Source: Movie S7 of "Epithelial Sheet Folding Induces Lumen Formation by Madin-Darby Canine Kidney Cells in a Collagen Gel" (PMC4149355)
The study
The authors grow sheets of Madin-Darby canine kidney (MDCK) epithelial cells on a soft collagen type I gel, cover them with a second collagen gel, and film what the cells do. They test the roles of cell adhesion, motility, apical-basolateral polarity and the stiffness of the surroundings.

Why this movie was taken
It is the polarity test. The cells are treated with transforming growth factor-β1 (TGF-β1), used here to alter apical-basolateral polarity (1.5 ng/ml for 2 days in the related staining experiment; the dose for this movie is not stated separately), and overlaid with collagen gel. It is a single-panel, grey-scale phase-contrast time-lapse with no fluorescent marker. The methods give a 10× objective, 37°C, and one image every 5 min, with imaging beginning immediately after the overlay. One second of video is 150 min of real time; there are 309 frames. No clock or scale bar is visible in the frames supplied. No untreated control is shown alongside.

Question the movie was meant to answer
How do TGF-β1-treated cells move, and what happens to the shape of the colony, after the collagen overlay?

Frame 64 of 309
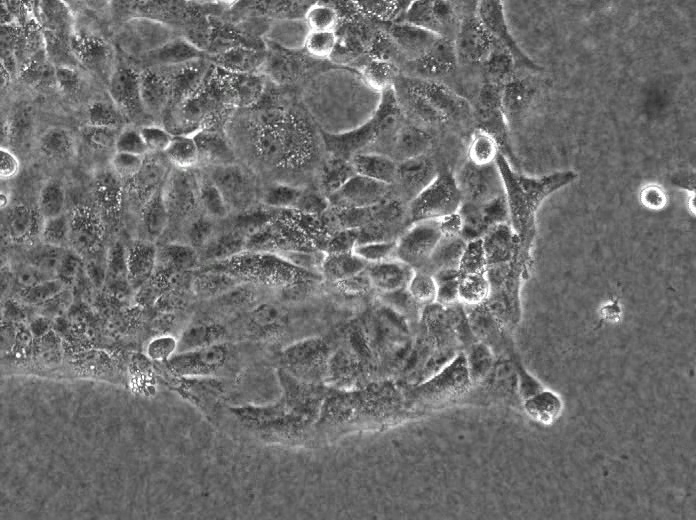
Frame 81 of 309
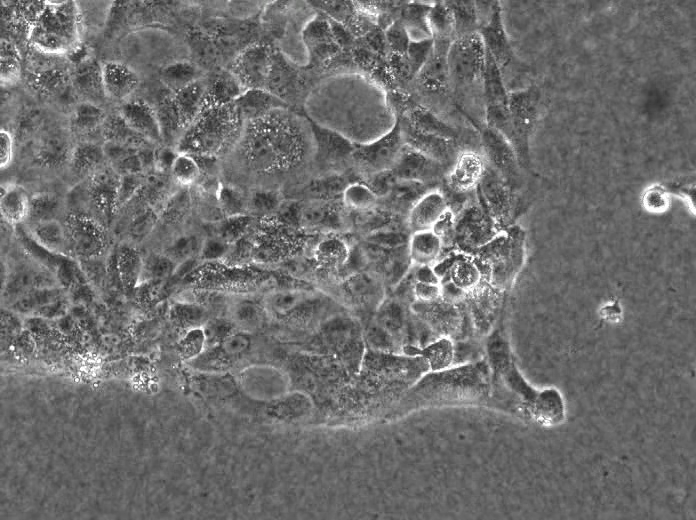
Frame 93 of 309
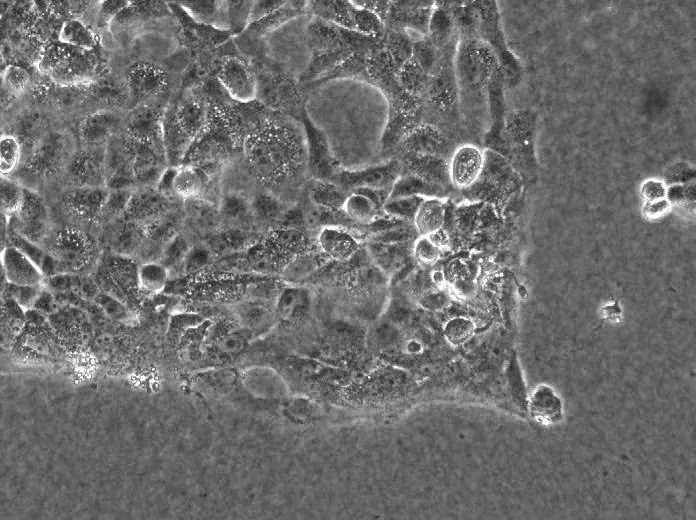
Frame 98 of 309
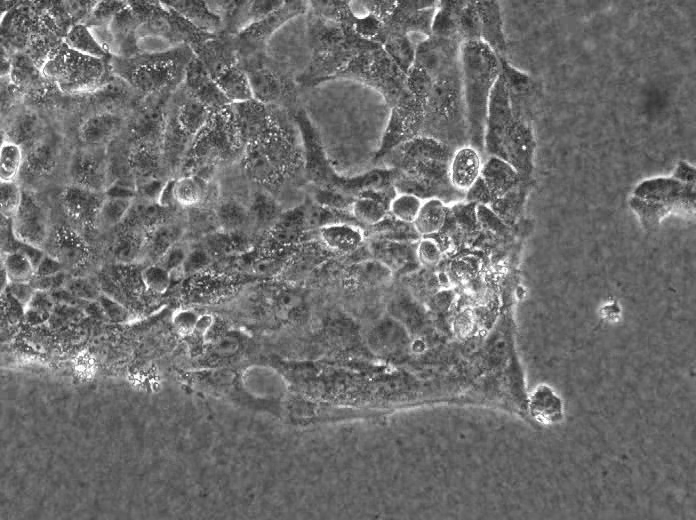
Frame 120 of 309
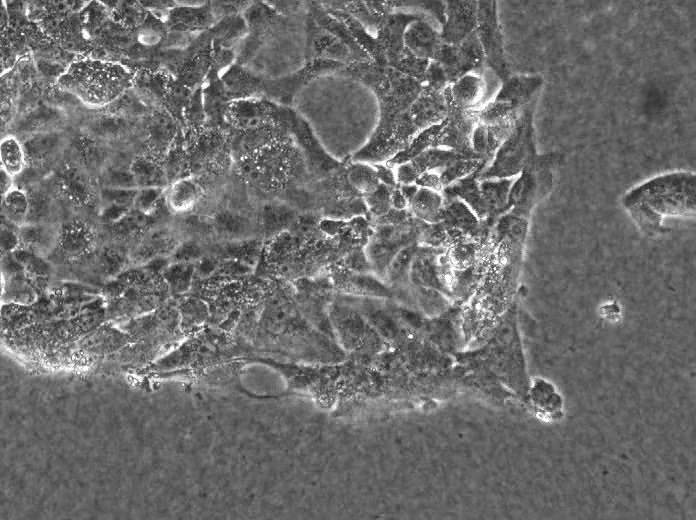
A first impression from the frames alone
Possible aborted start of a rim fold: a short line of compact cells forms inside the margin, then disperses. Bright, compact cells line up roughly parallel to the outer edge by frames 71–98, then give way to a granular patch by frames 115–124 without moving inward as a line. My summary records that the untreated overlay movie has a bright line just inside the margin by about 3 h. The treated cells may therefore begin rim compaction locally but fail to spread it (inference). That would shift the proposed defect from initiation to propagation. Death, blebbing or rounding without any fold could look the same.

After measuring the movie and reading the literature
Local cluster of rounded cells, cause unknown
In the only movie of TGF-β1-treated kidney cells, one cluster of rounded cells formed just inside one edge of the colony and became a grainy patch; nothing specific marks it as the start of the smooth fold seen in untreated colonies, and what caused it is unknown.

Untreated MDCK sheets under a collagen overlay turn over at the rim and sweep inward. The first reader suspected that TGF-β1-treated cells begin this turn at one edge and then fail.

What could not be tested comes first. Phase contrast gives no height, and there is one cluster in one treated movie. My own first cause, crowding by a retracting margin, failed: retraction did not predict brightening along the edge in four time windows (right margin n=18-19 segments, bottom n=24, all p 0.21 or more).

What is seen. Rounded, phase-bright cells gather inside the right margin from about frame 58 and resemble a short column at frames 76-98. Brightness in that band rises from 0.069 at frame 30 to 0.188 at frame 98, twice the bottom band or interior. At frame 84, 10 of 19 right-margin segments are bright against 2 of 24 bottom segments. Drift is small; brightness steps do not create the cluster.

What the stills hid. The brightest granular cell is already bright at frame 1. The 'line' is a clump of separate domes whose axis later turns oblique. It becomes a granular patch that stays bright. Its centroid does not move inward, although the strongest texture in rows 150-200 shifts about 100 px inward by frame 124 before jumping about.

Comparison. In untreated Movie S1 a continuous line appears in places by frames 28-34 and yields one inward diagonal; S7 by the same measure does not. S2 and S3 also fold coherently. None of these 3 shows the clump.

Reading. Local rounding and clustering with irregular overlap is the best description (about 60%); the cause is unknown, and death is hard to separate (about 20%). An aborted fold remains possible (about 12%): early confinement to one edge and the inward texture shift favour it. Against it are the missing line and lip, the late start and the pre-existing bright cell. Edge-biased responses to TGF-β1 are reported in mammary colonies (PMC10095504), so an edge position alone is not evidence of folding.

Source. The authors say treated sheets did not fold and moved randomly, and tie rim integrin-β1 to initiation. Fig. 5B at 6 h shows this clump unmarked; Fig. S7 shows heaped treated sections. What remains new is the timing and fate of one clump. A shift of the defect from initiation to propagation is not supported; confocal sections of treated edges at 4-10 h would decide it.

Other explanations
1. Aborted rim fold: about 12%.
 FOR: right-margin enrichment, parallel orientation at frames 80-88, inward texture shift in rows 150-200; a few treated sheets scored as folding (Fig. S7B mean about 0.12, read by eye).
 AGAINST: no continuous line or lip; bottom margin lacks it then; in S1 a continuous line appears in places by frames 28-34; S1 gives one inward diagonal, S7 by the same measure scattered positions; the brightest cell predates the event.

2. Mainly death or extrusion with debris: about 20%.
 FOR: granules, blebbed outlines, small bright particles.
 AGAINST: some domes stay smooth at frame 98. Individual fates were not tracked, so this is not separated well.

3. Edge-biased TGF-β1 response: untested, could underlie the best description. Others report EMT preferentially at free edges of mammary colonies. AGAINST: the bottom edge does not brighten early.

4. Focus or brightness artefact: about 3%. Steps exist, but the bottom band and interior do not rise equally.

5. Mitotic rounding alone or other: about 5%; divisions not scored.

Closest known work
- PMC4149355 (source; passages and figures opened): nearest. Same field, clump visible in Fig. 5B; loss of folding; heaped treated colonies in Fig. S7. Left as new: only the timing and fate of one unmarked clump.
- PMC10095504 (opened by keyword): TGF-β1 effects and EMT strongest at free edges of mammary colonies. Same: edge-biased response to TGF-β1. Differs: mammary cells on micropatterns, no overlay, no folding.
- PMC4231087 (opened by keyword; no match for overlay, TGF, fold or sandwich): polarity in matrix, not this experiment.
- PMC5015906 (abstract opening only): TGF-β1-induced EMT in MDCK; no clump described there.
No search hit described an arrested rim fold under TGF-β1.

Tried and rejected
- Retraction as cause: tested and not supported. Edge positions there are affected by projecting cells, so the test is coarse.
- S1 speed fit (0.40 px/frame): not used, as the tracked point jumps back at frame 146. Single-strip S1 peak tracking: unreliable.
- Optical flow: mostly leftward in the column box at frames 46-70, mixed later; it did not clearly detect the S1 front, so no weight either way.
- Blob counts: frames 71-98, 95 near and 136 far, not corrected for area; they neither confirm nor refute enrichment.
- Against 'just a general process': the largest blob is near the margin at every sampled frame from 73 to 127, and at the stricter threshold far blobs match it only from about frame 154. At the looser threshold a far blob is largest at frames 136, 172 and 199. 'Far' means from visible margins only.

